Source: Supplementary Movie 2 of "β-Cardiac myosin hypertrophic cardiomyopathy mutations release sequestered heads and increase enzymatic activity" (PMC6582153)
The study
The authors make recombinant human β-cardiac myosin carrying mutations that cause hypertrophic cardiomyopathy, and test with purified proteins how each affects the motor and its intramolecular interactions.

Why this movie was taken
It is an in vitro motility assay of one mutant, I457T, located in the transducer region of the myosin head. No cells are filmed. The coverslip is coated with I457T 2-hep HMM, a two-headed myosin fragment with a very short tail, held by a C-terminal tag; the myosin is not visible. The bright filaments are bovine cardiac F-actin (5 nM) labelled with TMR-phalloidin, in 2 mM ATP at 23°C. A companion movie shows wild-type myosin. Single-channel TIRF, 100x objective, 1 frame per second (300 ms exposure), 60 frames, clock 0 to 59 s. Scale bar 10 µm.

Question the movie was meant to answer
Do actin filaments move over a surface of I457T myosin, and if so how fast and in what manner?

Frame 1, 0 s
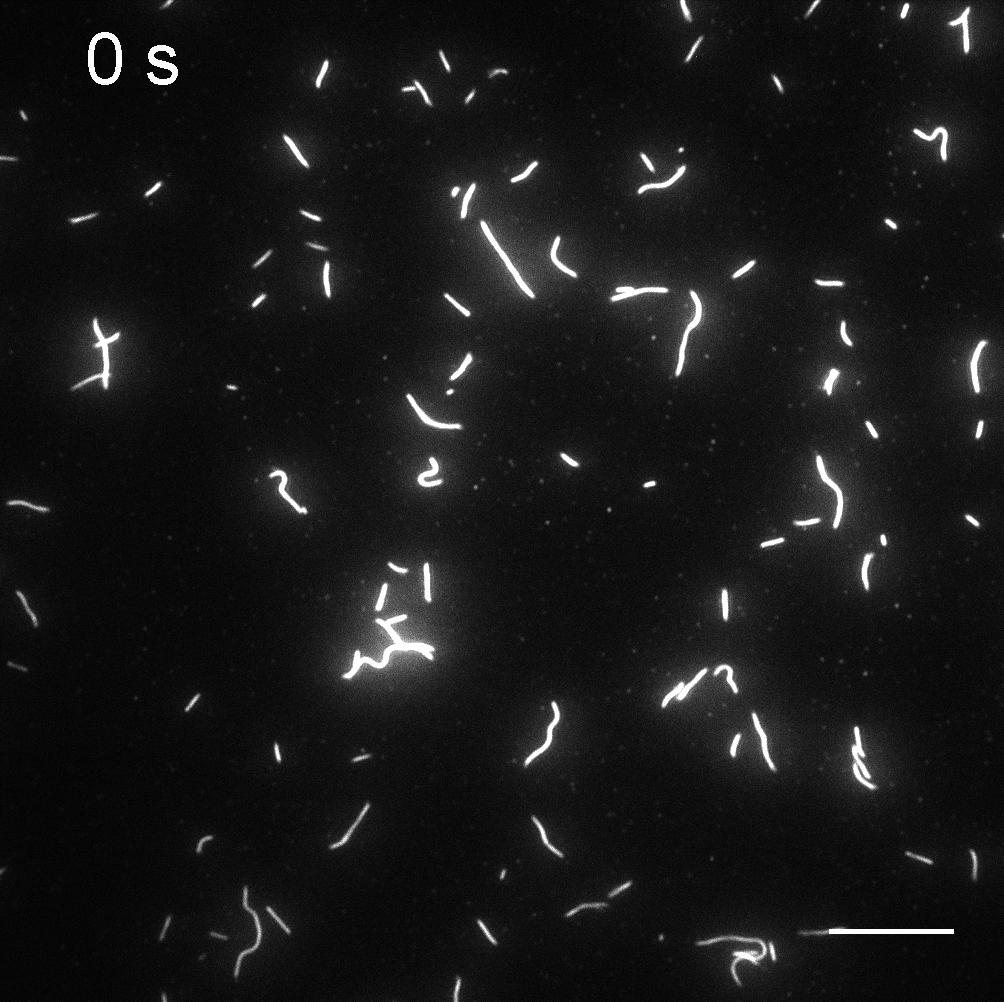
Actin filaments are lying on a bed of I457T myosin, apparently held close to the glass by heads we cannot see. Dozens of TMR-phalloidin-labelled filaments, from under 1 to about 7 µm long, are sharp along their whole length, so they are not swinging freely in solution during the 300 ms exposure. Many are bent, as expected of flexible polymers held at several points, and a few overlap in tangles.

Each two-headed myosin is anchored by its C-terminal tag, leaving its heads free to work. In the known cycle, a head with ADP and phosphate binds actin, releases phosphate as its lever arm swings, then releases ADP; new ATP detaches it. With the myosin fixed, the strokes should push each filament along its own axis, pointed end leading. Velocity largely reflects stroke size and how long heads stay attached, and 2 mM ATP should make ATP binding fast.

I457T lies in the transducer, the central β-sheet region coupling the nucleotide pocket to the actin interface and lever arm, so it could alter stroke, kinetics or both. One frame cannot distinguish sliding from static binding: smooth axial gliding would barely blur a filament. The coming frames must show whether filaments follow their own paths, stall or detach.

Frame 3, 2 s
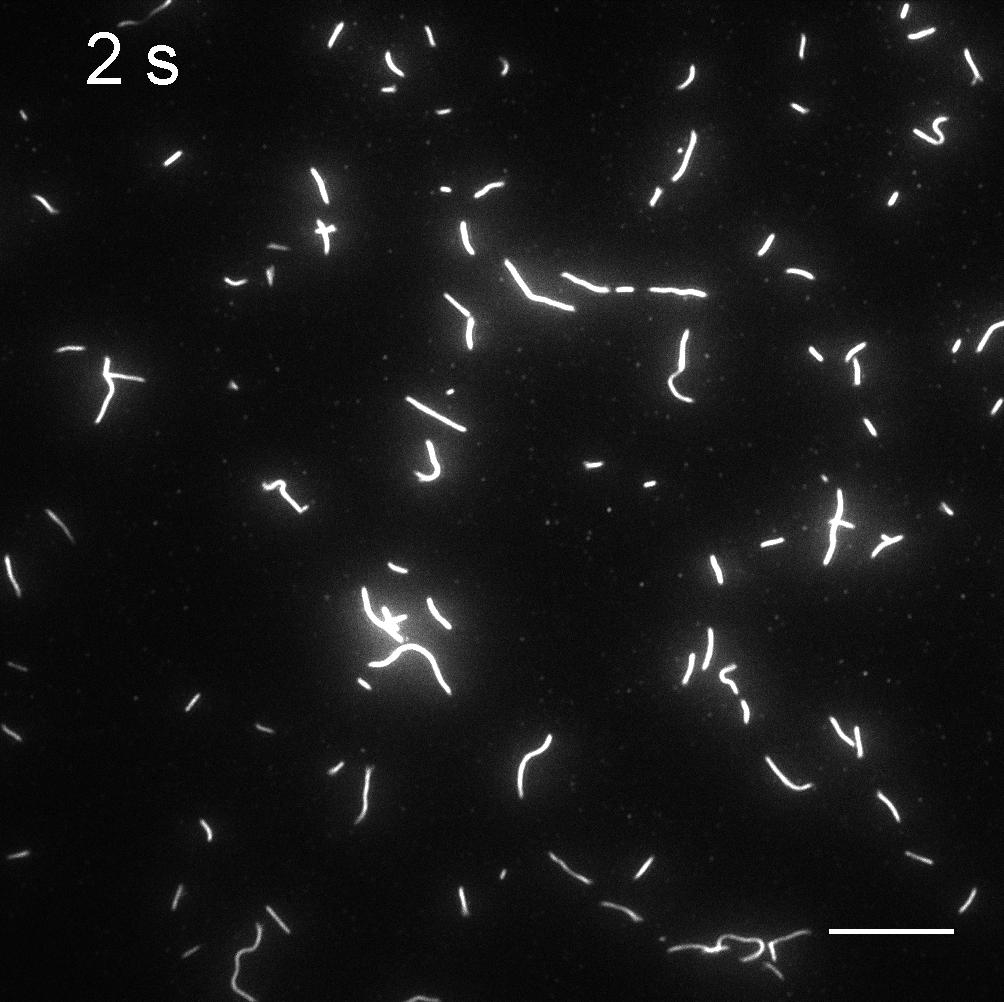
I457T myosin is powering actin movement: most filaments slide lengthwise, each rear following the track its front laid down. The long straight filament advances about 3.5 µm in 2 s, bending as its front steers onto a new heading, so it moves at roughly 1.7 µm/s, a little above the typical mobile filament (about 1.4 µm/s). Neighbouring filaments head in different, even opposite, directions, which rules out flow and fits randomly oriented filaments, each driven according to its own polarity. Published wild-type human β-cardiac speeds vary with construct and conditions and reach about 1.4 µm/s in one S1 study [PMC5220080], so the companion movie is the proper control. There, wild-type myosin moves actin at only about 0.5 µm/s, so the mutant is fast. A shorter attached time, perhaps from quicker ADP release, or a larger stroke could explain it.

A minority, mostly short, stay put. One remains behind as its overlapping partner slides off. The hooked filament keeps one end fixed while the rest bends, probably because working heads push against a dead or damaged head that will not release.

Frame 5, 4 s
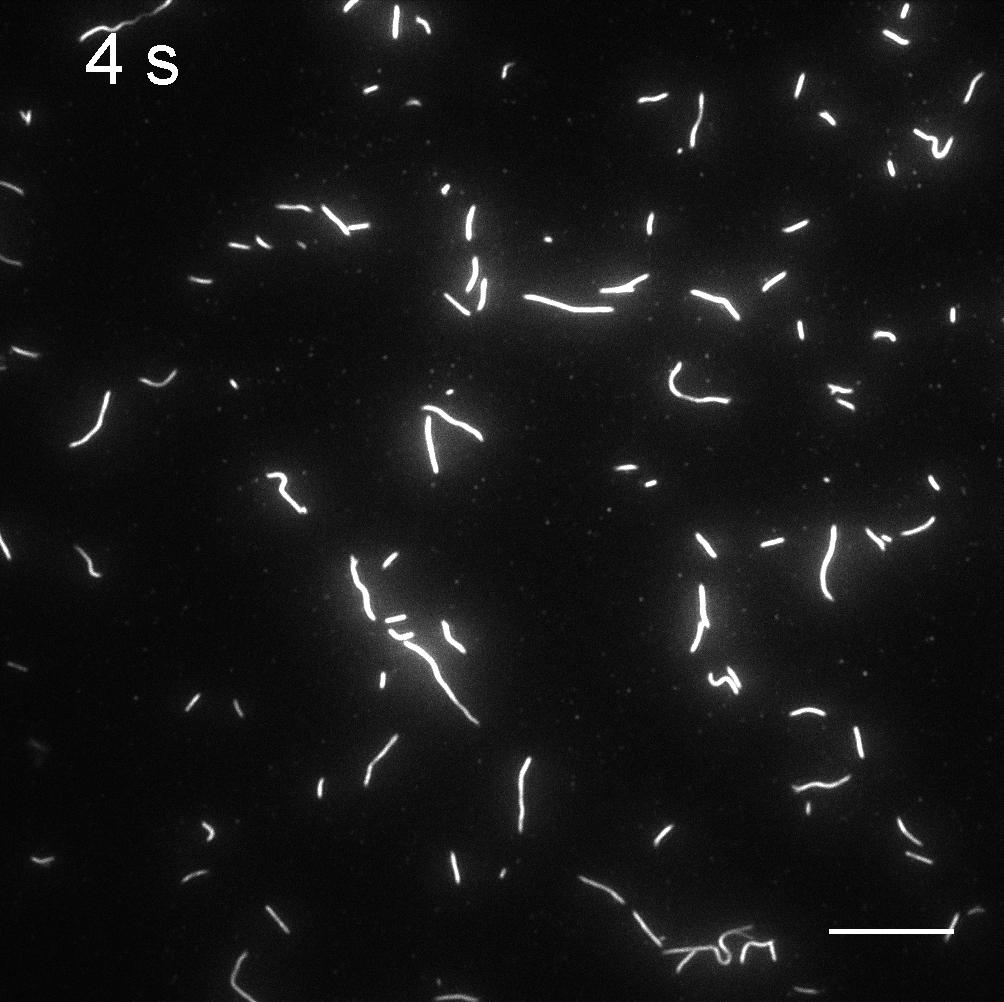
The I457T heads keep driving the filaments without interruption: the long filament's front advances about 1.4 µm in one second and 1.8 µm in the next. Most neighbours are slower, at about 1.1–1.5 µm/s. One strongly curved filament feeds its rear through the same bend, showing that closely spaced heads keep its path confined. A filament only about 1.5 µm long keeps nearly the same pace, so even a few heads seem enough to support near-full speed.

Crossed filaments separate, and two neighbours pass in opposite directions, so these contacts are overlaps, not lasting cross-links. Another filament slides past a short stuck one, its front veering onto a new heading.

Several short filaments have not moved at all, suggesting firm attachment rather than brief pauses. Two longer ones writhe with one end held; the buckling fits working heads pushing against a stuck segment, probably a non-cycling head, though surface adhesion could also do this.

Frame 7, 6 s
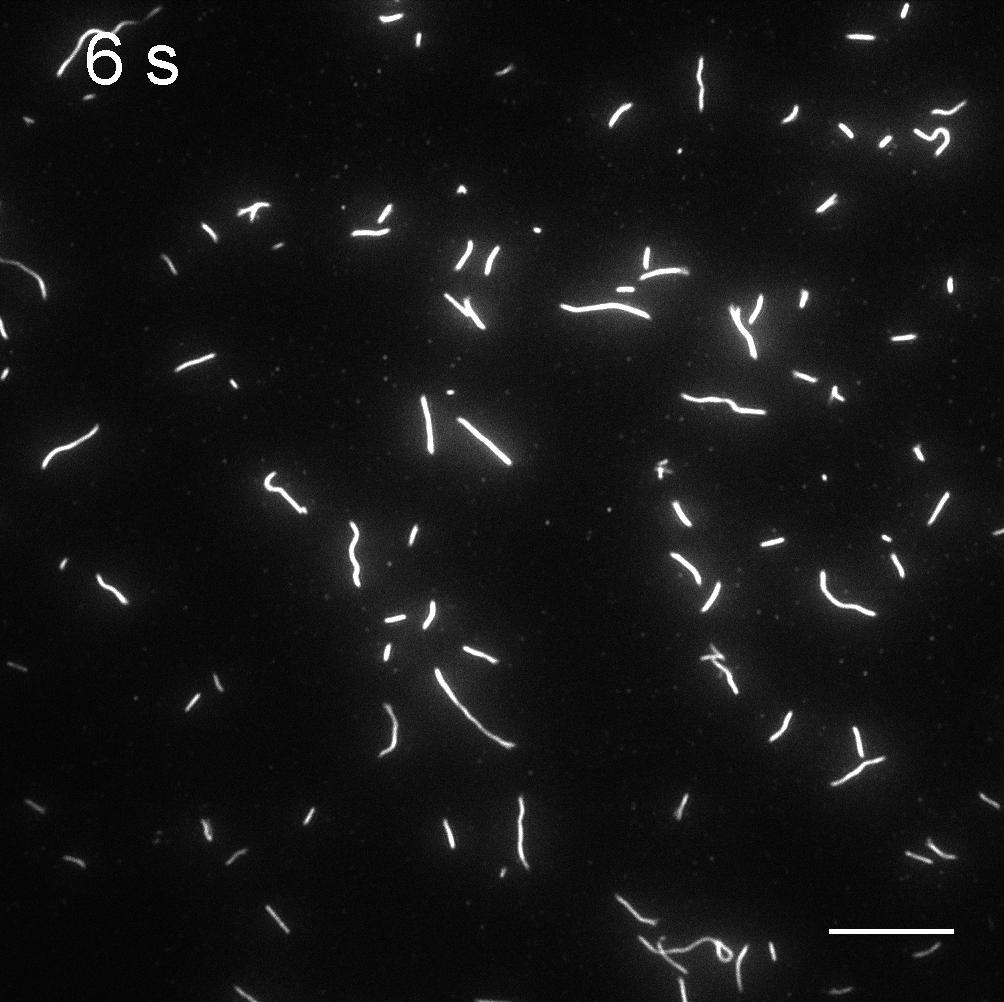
I457T heads still propel most filaments at an unchanged pace: the filament followed from the start covers about 3.3 µm in 2 s, and the typical mobile filament about 2.8 µm (1.4 µm/s), with no sign of slowing. Speed is not uniform, though. A straight filament about 4.5 µm long manages only about 0.5 µm in the first second and then about 1 µm in the next, so something is holding it back without stopping it, perhaps a few heads that detach slowly or damaged heads that bind weakly.

The heads also handle obstacles. One filament reaches a short immobile one, swings its front onto a new heading and slides over it at full speed, since heads beyond the contact can catch its leading tip.

The hooked filament keeps the same end pinned while its free part re-buckles, and a filament in the lower tangle is curled into a tight loop. Bending actin this sharply needs only sub-piconewton forces, so a few working heads would suffice. Several short filaments remain stuck.

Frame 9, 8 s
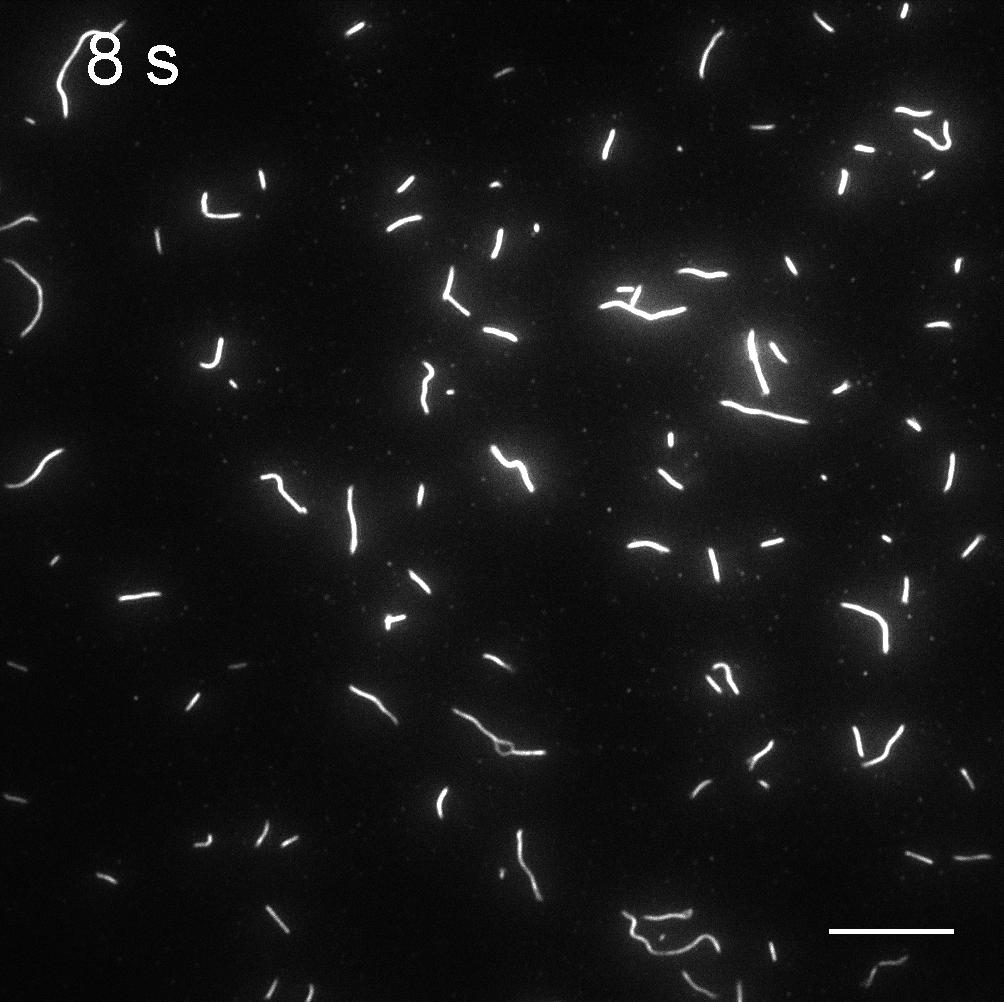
I457T heads keep most filaments gliding at about 1.2–1.5 µm/s, with no sign of slowing. The roughly 4.5 µm laggard covers about 1.6 µm in the first second, so its drag was temporary; in the next, its front gains only about 1 µm while its rear keeps pace, and it kinks.

That axial compression is the clearest new event, and it recurs. A straight filament near the centre moves almost 2 µm in the first second; its rear then keeps advancing while its front gains only about 1 µm, and it buckles into a zigzag. A longer filament below it has a lagging front too, and by 8 s its slack has formed a small loop mid-length. Heads behind are probably pushing against a transient load near the front, such as slow-releasing heads; a poorly attached front that strays off course could also contribute.

The lower tangle's loop has opened, so such bends can be reversible. Several filaments still writhe around one fixed end, and the same short ones remain immobile, consistent with local, lasting attachment rather than general loss of motor activity.

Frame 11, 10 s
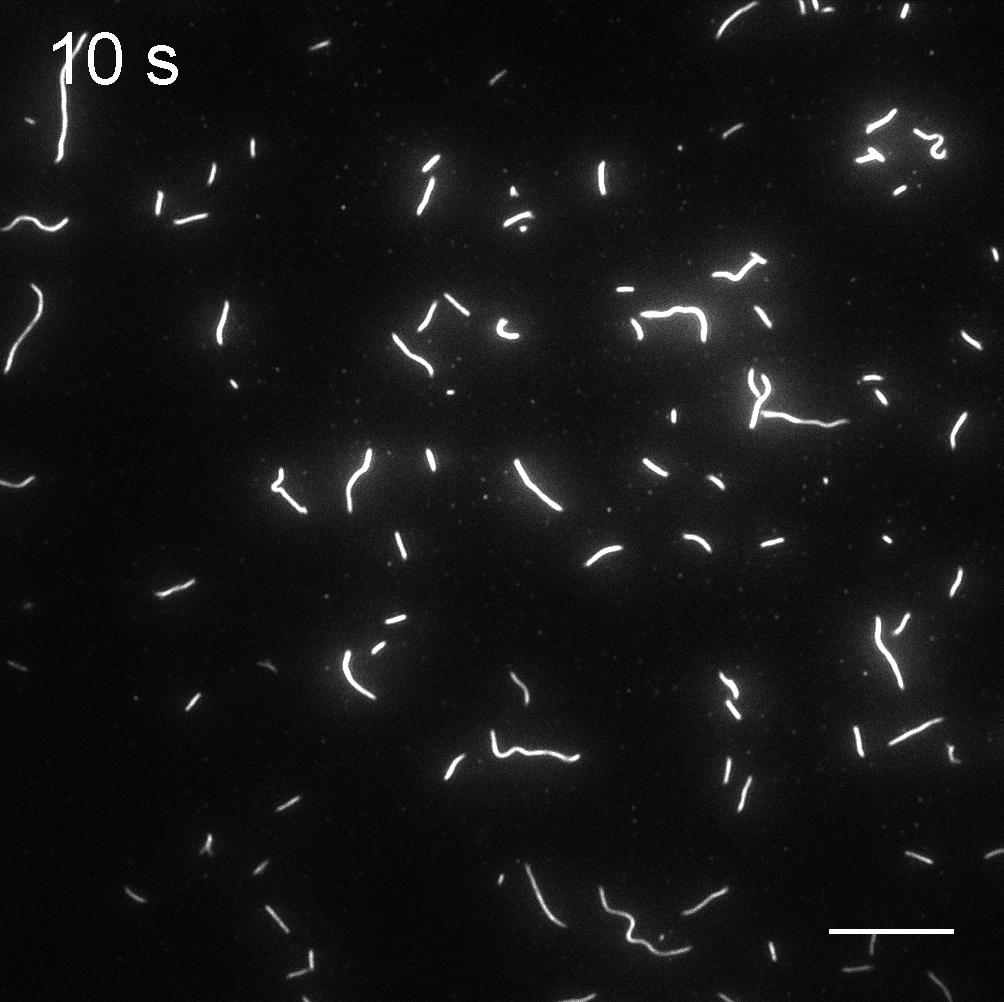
I457T heads relieve some of the compression they built up. The zigzag filament straightens as its front regains about 1.3–1.5 µm/s, and the long filament's loop is gone by 9 s, although it stays wavy because its front still lags its rear. The blocking load was therefore temporary in the first case and eased in the second, consistent with slow-releasing heads eventually letting go.

The opposite happens to a filament about 2.5 µm long near the centre. One end stays put while heads drive the other toward it, folding the filament into a zigzag and then a tight C. A non-cycling head probably holds its front. The hooked filament also remains pinned at the same end.

Unpinned filaments keep gliding at about 1.3–1.5 µm/s. What looked like one bent filament at 8 s was a mobile one overlapping an immobile one, which it has now cleared. The two lower tangled filaments part in opposite directions, so motor force readily separates such overlaps.

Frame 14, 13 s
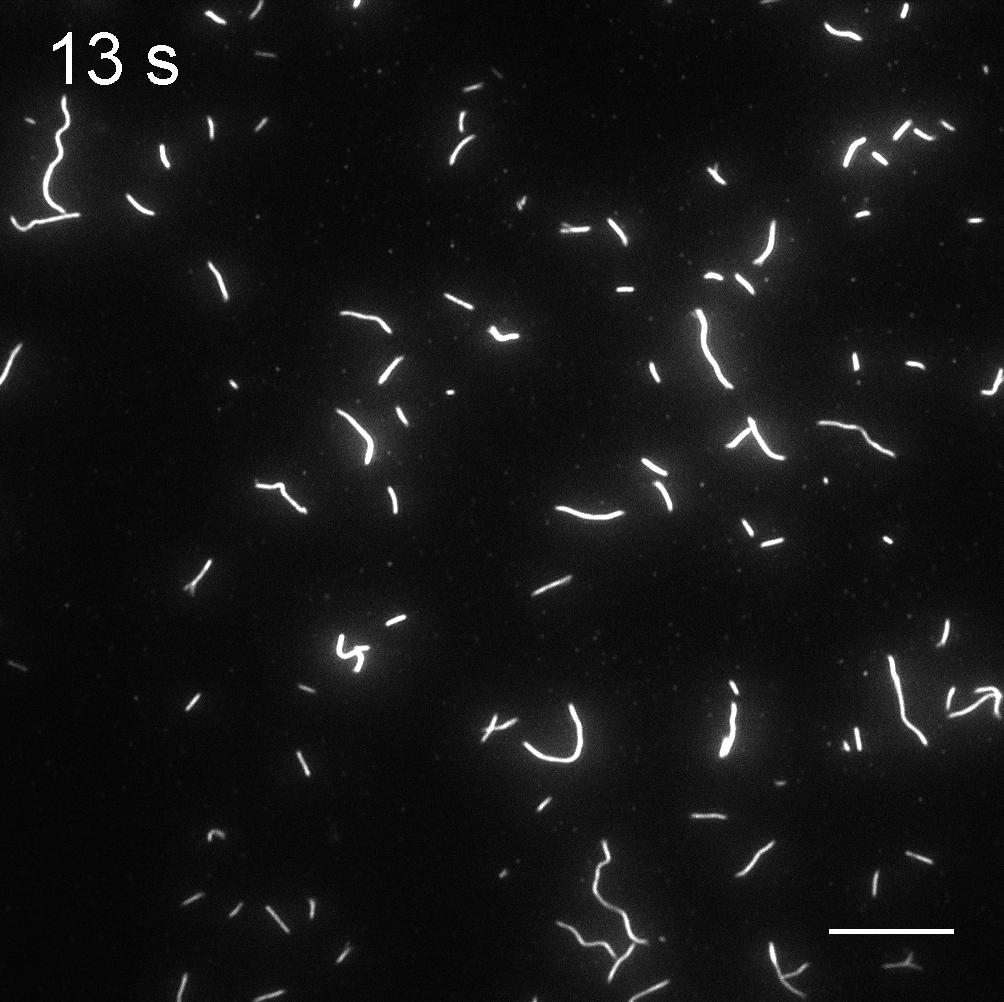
Unpinned filaments keep sliding at about 1.3–1.6 µm/s on I457T heads. The sharply bent filament near the centre draws its rear through its own corner and comes out nearly straight. The kinked one below it rounds into a smooth U as its front turns, so its earlier compression has eased.

The C-shaped filament shows what pinning does: one end stays fixed while the rest straightens almost fully by 12 s, then buckles again by 13 s. The straightening is probably elastic recoil as heads on its free part release; renewed strokes then push it back toward the unyielding attachment. Another filament, left of centre, crumples as its rear advances while its front hardly moves, though a short filament running across it confuses the outline.

A filament under 1 µm long pivots, then disappears by 12 s. It probably detached, because so few heads can reach it. The familiar short immobile filaments have not moved, so their attachment outlasts this period of active sliding.

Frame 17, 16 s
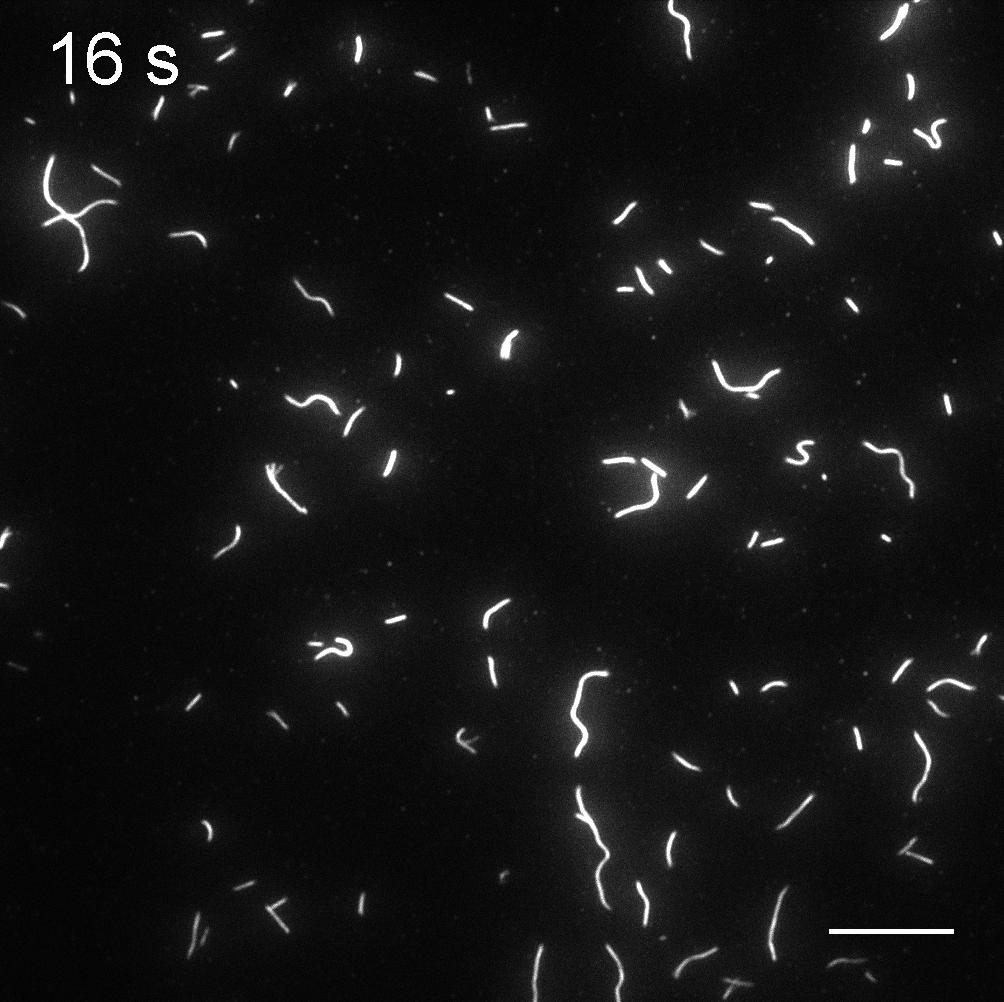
I457T heads continue to drive unpinned filaments at about 1.2–1.5 µm/s, so 16 s of cycling with 2 mM ATP has produced no obvious slowing. The long filament at upper left slides across another mobile filament with its front advancing about 5 µm in 3 s. Contact with actin therefore does not brake it; heads beyond the crossing keep capturing its front.

The contrast is with local arrest. An S-shaped filament right of centre was gliding until about 15 s; then its front stops while its rear moves on, folding it. A newly met non-cycling head probably caught its front. Left of centre, the hooked filament keeps the same lower end fixed, then largely straightens by 16 s, its free end blurred by movement within the exposure. The C-shaped filament instead swings about its fixed end and folds again.

Pinning can thus start mid-run, yet the same short filaments remain immobile while mobile neighbours pass alongside.

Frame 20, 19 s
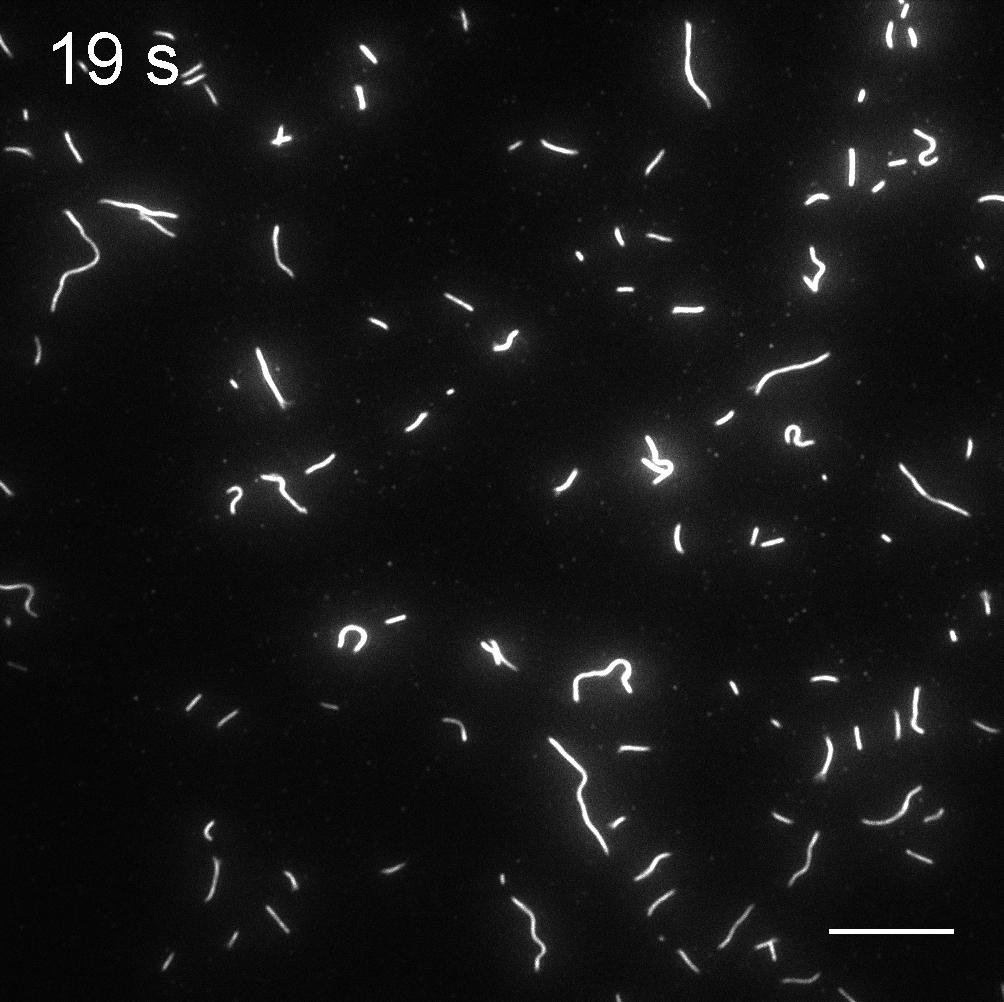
I457T heads propel unpinned filaments at about 1.2–1.5 µm/s, still without decline. The U-shaped filament right of centre straightens as its front advances about 1.5 µm each second and its rear follows, and the crossed pair at upper left separates.

The curved filament near the centre shows a mid-run arrest. Its front slides over a short immobile filament at normal speed until 18 s, then stops about 2 µm beyond it. Its rear still advances about 1.6 µm in the next second, folding the middle into a hook. The halt came after the tip passed the crossing, so a non-cycling head near the tip is likelier than the obstacle. The long bent filament lower down likewise arches as its front stalls.

The S-shaped filament has kept one end fixed through 19 s while the rest refolds, so its hold has lasted at least three seconds, far longer than a normal cardiac myosin attachment at 2 mM ATP. That favours a damaged head or surface adhesion.

